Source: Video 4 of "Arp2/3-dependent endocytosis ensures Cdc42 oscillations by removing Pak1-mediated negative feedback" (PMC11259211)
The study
The authors use live imaging and mathematical models of the rod-shaped fission yeast Schizosaccharomyces pombe, which grows from its two ends, to ask how branched actin and endocytosis relate to the behaviour of the polarity GTPase Cdc42 and its regulators at the cell ends.

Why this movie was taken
It is the drug-treated member of a pair; the other movie (Video 3) shows a DMSO-treated control cell. The cell expresses Pak1-mEGFP, a fluorescent tag on Pak1, a kinase that binds active Cdc42. It is treated with 100 µM CK-666, which inhibits the Arp2/3 complex and so blocks branched actin assembly, needed for endocytosis in this yeast. Single panel, one channel, apparently inverted grey scale (darker = more Pak1-mEGFP). Epifluorescence (wide-field) time-lapse, one image every 30 s for 20 min; the printed clock runs from 00:00 to 00:20 (apparently hours:minutes). Played at 7 frames per second. No scale bar is visible in the frames supplied.

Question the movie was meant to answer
How does the Pak1-mEGFP signal at each of the two cell ends behave over time when the Arp2/3 complex is inhibited?

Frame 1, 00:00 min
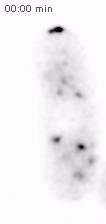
Pak1 is concentrated at just one end of this fission yeast cell. The kinase binds GTP-bound Cdc42, so it serves as an indirect and imperfect marker of active Cdc42: it is also thought to feed back against Cdc42 activation [PMC7464287, PMC8228308]. In growing cells, guanine nucleotide exchange factors switch Cdc42 on at the tips, a scaffold that links active Cdc42, Pak1 and an exchange factor reinforces each patch, and GTPase-activating proteins switch it off. Earlier work found that active Cdc42 rises and falls at the tips, often in opposite phase at the two ends, as they compete for shared components while negative feedback weakens the stronger one [PMC8228308]. CK-666 tests whether Arp2/3-built branched actin, and the endocytosis it drives against high turgor, shapes that cycle.

At time zero the cell is strongly monopolar. Pak1 forms a compact patch on the dominant tip, with a smaller lobe to one side, and covers only part of the dome; the opposite tip has almost none. Several Pak1 puncta lie along the cell body, the strongest in the half away from the dominant tip. The DMSO control also starts with many such puncta, so CK-666 need not cause them; Pak1 is known to enter stress granules when glucose runs out [PMC8318594], but wide-field imaging cannot tell granules from cortical clusters. One frame cannot tell whether the asymmetry is a passing phase or a drug-stabilised state.

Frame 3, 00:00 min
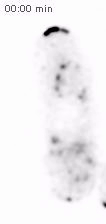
Pak1 now covers more of the dominant tip within a single 30 s imaging interval. The compact patch has lengthened into a curved band down one flank of the dome, and a separate, fainter segment sits on the other flank. Scaffold-based recruitment of exchange factor and Pak1 at the patch edges is a likely cause, with additional Pak1 drawn from the cytoplasm.

The opposite tip has gained one small Pak1 spot while the dominant tip shows no loss, so this is not a transfer between ends. It may be a nascent Cdc42 cluster. However, a spot also appeared in the neighbouring cell and the body puncta look different throughout, so a focus shift could explain part of these changes, including the apparent broadening. The strongest puncta in the far half have faded or dispersed, which makes them mobile or short-lived, or simply out of focus. The cell remains strongly monopolar.

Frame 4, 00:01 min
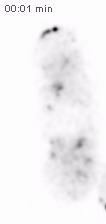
Pak1 has left much of the dominant tip within about 30 s: its signal there has fallen by roughly 70%, so the spread seen in the last frame did not hold. The segment on one flank of the dome is gone, and the thick band has thinned to one dense cluster near the apex, with a weaker arm reaching slightly farther down the other flank. The patch is being remodelled within the tip: local removal, perhaps through Cdc42 inactivation by GTPase-activating proteins, outpaces scaffold-based reinforcement except in the remaining cluster. Fast loss is therefore still possible in CK-666, though one drop does not show that any slower feedback is intact.

The opposite tip gained nothing and lost its small spot, so the Pak1 did not move to the other end. It may have entered the cytoplasm, although no clear cytoplasmic rise shows this. The neighbouring cell's spot also weakened and the body puncta rearranged, so a focus change may exaggerate the loss. The cell is still monopolar, but more weakly.

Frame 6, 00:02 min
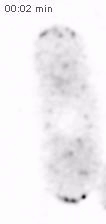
The cell has reversed its Pak1 polarity within about a minute: Pak1 now dominates the formerly empty tip. A compact patch appeared there while the old tip, already much weakened, still held a small dense cluster. By the next image the new patch had widened into a band of clusters with a separate bright spot, and the old tip had only weak fragments scattered across its dome. Most of the old tip's Pak1 had gone before the new site began to grow, so the new patch cannot have driven that earlier collapse. Loss probably freed scaffold and exchange factor that the new site then used; competition may have helped clear the remainder.

The new patch is modest, about a third of the old tip's earlier peak. The body puncta faded too, and may have supplied Pak1. The cell's outline also widens visibly over this minute, which suggests the focal plane is moving toward the cell's middle and could exaggerate the swap, but the old tip's fragments remain sharp. The starting asymmetry was therefore not locked in by CK-666; a single reversal does not yet show oscillation.

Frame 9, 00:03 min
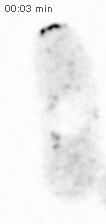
The cell has switched polarity back: Pak1, and so probably active Cdc42, has left the recently dominant tip and rebuilt a dense band on the original one. The order is the opposite of the first switch. Pak1 at the newer tip shrank to a small patch while the original tip was also nearly empty; the original tip then regained a cluster on one flank, which grew along the dome to the apex as the last spot at the other end vanished.

Because loss began first, competition from the rebuilt patch cannot easily explain it. Local inactivation, perhaps by GTPase-activating proteins or Pak1-dependent feedback, probably weakened the newer patch and freed scaffold and exchange factor. Positive feedback could then amplify a remnant on the flank. A focus shift might explain the shared dip, but less easily the regrowth.

Two opposite switches resemble one anticorrelated cycle, so CK-666 has not abolished alternation here, although regular oscillation remains unproven.

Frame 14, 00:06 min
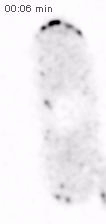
The original tip has kept most of the Pak1 for about two and a half minutes, while its patch is rebuilt almost every image. Its band broke into separate clusters, with a short-lived segment on the far flank. Pak1 then concentrated mainly near the apex before a chain of clusters spread across the dome again. Small Cdc42 clusters probably compete for scaffold and exchange factor within this tip, as local inactivation removes some and positive feedback builds others.

The opposite tip repeatedly gained weak Pak1 spots and now has two at its edge, but none grew into a patch. They may be nascent sites held back by the dominant end, although the neighbouring cell's spot brightened at similar times and the cell's outline is still widening, so a shifting focal plane could contribute.

Pak1 has most recently risen at both ends, with no third reversal, so irregular switching fits the record as well as an anticorrelated cycle does.

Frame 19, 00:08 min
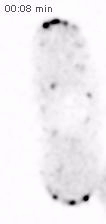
The cell has become bipolar: Pak1, and so probably active Cdc42, now holds substantial clusters at both ends. The original tip strengthened first, as its separate clusters merged into a dense band over the apex. Meanwhile the opposite tip formed one bright cluster that collapsed to weak spots within about 30 s, then built a lasting set of three along its dome. This rebuilding began while the original band was still strong; only afterwards did that band shrink to two main clusters with a faint tail.

Competition is therefore not strictly winner-takes-all here. The second tip probably drew on spare cytoplasmic scaffold and exchange factor, and may then have helped weaken the first, though local inactivation there would look the same. This revises my suggestion that the dominant end was holding those spots back. The neighbour's spot faded as this tip gained Pak1, so a shared focus change is a less likely cause.

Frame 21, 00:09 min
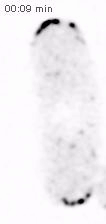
The cell stays bipolar for another minute, and the original tip recovers while the other end still holds its Pak1. At the original tip, the apical cluster enlarges first; it then appears to join the neighbouring cluster in a thick band down one flank, as the weak spot on the other flank becomes a dense, separate cluster. Active Cdc42 is probably being reinforced at several sites there. The opposite tip turns over more than it grows: its three clusters become two with faint arms, then a chain of about four smaller ones.

Since the original tip strengthened without a clear collapse at the second, the two ends are not simply trading a fixed pool. This weakens my suggestion that the second tip's rise caused the earlier dip; local fluctuation fits as well. Several body puncta faded and may have supplied Pak1, though focus could contribute. Two minutes or less of coexistence cannot show whether alternation has stopped.

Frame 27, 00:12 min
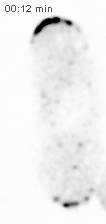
Pak1 remains at both ends for about three more minutes, peaking at both together before the original tip widens its lead. Its thick band first broke into small clusters within about 30 s, without a clear gain at the other end. By 10:00 clusters had spread across the original dome while the second tip merged three clusters into its strongest patch so far, the most bipolar state yet. The original clusters then merged at the apex and became a dense band down one flank, probably as scaffold-based feedback outpaced removal.

The second tip went to two clusters and then nearly emptied within 30 s while the original tip stayed strong. It partly recovered as the original tip strengthened further, then weakened to a short central cluster with faint side spots. Shared gains argue against strict exchange of a fixed pool, although competition may contribute to the latest imbalance.

The neighbour's spot disappeared and returned with the second tip's last swings, so focus could exaggerate them. Rapid cluster turnover persists in CK-666, but no full reversal or regular alternation appears here.

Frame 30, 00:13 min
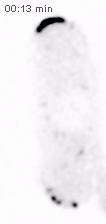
The original tip dominates through this interval and reaches its highest Pak1 level so far at about 13:00, while the second tip keeps only small, short-lived clusters. The dense band from one flank to the apex persists for about 1.5 min. Only its edge is unstable: a cluster just past the apex disappears, returns against the band, then is lost again. Reinforcement probably exceeds removal across the band's core. Weaker negative feedback in CK-666 could contribute, but the DMSO control cell also carries dense bands at its tips, so the band alone does not show a drug effect; it looks saturated, so changes in its Pak1 level may also be hidden.

At the second tip, the short central cluster becomes two dense spots, which fade within about 30 s; Pak1 then returns as a flank pair and a separate spot nearer the apex. The neighbour's spot was clear during that fading, so uniform defocus is unlikely. The original band was longer then and shortened as the second tip recovered, which hints at competition, but these changes are no larger than the usual flicker.

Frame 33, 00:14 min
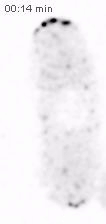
The original tip's dense band has broken up within about a minute, losing more than half of its Pak1. Pak1 first thinned at the band's flank end and near the apex. The band then split into three separate clusters with a faint flank remnant, the farthest cluster now sitting beyond the band's former apical edge. Pak1 was lost between surviving foci while positive feedback probably built a new one, so removal can still dismantle a strong patch in CK-666.

The second tip did not benefit. Its spots dimmed as the band thinned, and now form a short, weak chain toward its other flank. Loss at both ends argues against competition as the main cause here; local inactivation at each tip fits better. The cytoplasm looks slightly stronger, consistent with released Pak1, but the body puncta do not brighten, and a focus shift or altered contrast scaling could also contribute. The original tip remains dominant, without reversal.

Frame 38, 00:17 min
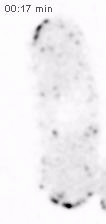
The balance between the ends has tipped: Pak1 now covers more of the second tip than the original one, the first such shift since the early reversals. Loss came first. The original tip's three clusters became two, then mainly a single apical one, while the second tip's brief cluster faded almost completely. Within about 30 s, by 16:00, the second tip built a dense cluster that brought the two ends close to equal; it then had two, and finally an uneven arc across its dome.

Meanwhile the original tip's cluster shifted toward one flank and lengthened, then gave way to a weaker band lower on that flank. Local inactivation may have freed scaffold and exchange factor, which positive feedback captured at the second tip; competition may have driven the later weakening. The neighbour's spot is also clear now, so focus could exaggerate the gain.

Both ends remain occupied, so this is a partial swap. Together with the early reversals, it shows that Pak1 can still shift between ends in CK-666, though irregularly; whether active Cdc42 shifts with it is not reported here.

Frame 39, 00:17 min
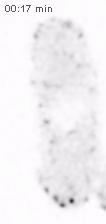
Pak1 has dropped at both ends within about 30 s, almost emptying the original tip and leaving the second tip dominant because it kept a larger share. The original tip's flank band has collapsed to a faint remnant, with weak spots near the apex and on the far flank. The second tip's arc has broken into separate foci: its dense apical cluster gave way to smaller ones, and a spot appeared farther up one flank.

The partial swap is now close to a full reversal, but the second tip did not gain as the original emptied, so competition alone does not explain this step. Local inactivation at each tip, with some foci surviving through positive feedback, is one possibility. However, the neighbour's spot and the body puncta weakened as well, and the cytoplasm did not brighten as release would predict, so a focus shift may account for part of the shared loss, although the second tip's foci remain sharp. If real, the drop shows that patches in CK-666 can still disassemble quickly.

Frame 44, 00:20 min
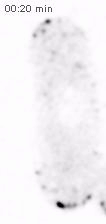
The second tip keeps most of the Pak1 to the end of the movie, so its lead has lasted about 3 min, but its clusters keep re-forming. Its separate foci give way to a short apical band, then mainly one dense cluster; within about 30 s three strong clusters form, then weaken before one intense cluster and a thin tail remain. The original tip holds only a few small Pak1 spots, which move from one shoulder to the other and end as one dense spot with two weaker ones, at less than a twentieth of its peak Pak1. It does not refill as the second tip's signal rises and falls, so these late swings are not a trade between the ends. The second tip's strongest gain came while the neighbour's spot was faint, making focus an unlikely cause of that gain.

Pak1 is an imperfect stand-in for active Cdc42: because it can also feed back against Cdc42 activation, without endocytosis it might linger where Cdc42 is inactive. Here Pak1 remains clustered and favours one end for minutes at a time while individual clusters still vanish quickly. Impaired removal is possible, but testing it needs direct Cdc42 and exchange-factor reporters in the same cell.

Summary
Fission yeast marks its growing ends with active Cdc42. Exchange factors and a scaffold reinforce each patch, while GTPase-activating proteins and negative feedback limit it. Pak1 binds active Cdc42 and is also thought to restrain its activation [PMC7464287, PMC8228308], so Pak1 at a tip does not by itself show how much Cdc42 is active there.

In this CK-666-treated cell, Pak1 began on one tip (00:00) but most of it was lost within a minute. A modest patch then dominated the opposite tip at 00:02, and the original tip led again by 3.5 min. From then until about 16 min the original tip led without interruption, its Pak1 building up to a peak near 13 min before collapsing over about 4 min. The second tip joined it from about 7.5 to 12 min, most strongly at 00:10, when both ends were high together. The second tip led from about 00:17 to the end at 00:20, while the original kept only weak spots. Beneath this slow course, clusters formed, merged and vanished within 30–60 s, probably through reinforcement and local loss. Competition between ends may explain some shifts, but not the gains and losses both ends shared.

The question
With Arp2/3 inhibited, Pak1 stayed clustered at one or both ends but drifted slowly and irregularly between them. The two tips showed no overall opposition (correlation +0.28, and about −0.1 once slow trends are removed), and no regular period. In the DMSO control movie both ends carried Pak1 almost throughout; one tip repeatedly dipped and refilled within about 1–3 min, and fast changes at the two ends were opposed (about −0.4). Each control tip's level was almost unrelated to its level a minute later, whereas here it stayed correlated for about two minutes (0.78 at 1 min and about 0.5 at 2 min for the original tip). That fits slower tip-level turnover and weaker alternation in CK-666.

This is one cell of each kind, so it does not establish a drug effect. Saturated bands, focus shifts and 30 s sampling also limit the amplitudes; the cell's outline widened by about 40% in the first 6 min, probably from a moving focal plane, so the early swap is less secure than the later changes. Quantified traces from many treated and control cells are needed.

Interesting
First, each tip holds several Pak1 clusters that break up and re-form, as at 00:09 and 00:14. The control tips are also clustered, so this is not special to CK-666. Cdc42 sites may compete within a tip as well as between tips. I am confident of the clusters, less of the competition. Fast confocal imaging of Pak1 with an active-Cdc42 reporter and the exchange factor Scd1 could test it.

Second, strong Pak1 puncta in the cell body faded over the first 3 min, and the same happened in the DMSO control, so CK-666 is unlikely to be the cause. Pak1 enters stress granules during glucose starvation [PMC8318594], so a brief response to mounting that then resolves is possible; focus or bleaching could also contribute. Z-stacks with granule markers, started at different times after mounting, would help.

Third, Pak1 and active Cdc42 may come apart without branched actin. Here Pak1 changed its favoured end, whereas in the companion movie of an active-Cdc42 probe in CK-666 one end stayed much the brighter for most of the first half hour. These are different cells and microscopes, so confidence is low; imaging both markers in one treated cell would test it. The cell's apparent lengthening is not good evidence of growth, since nearly all of it came in the first 10 min, mostly along with the apparent widening, and then stopped.

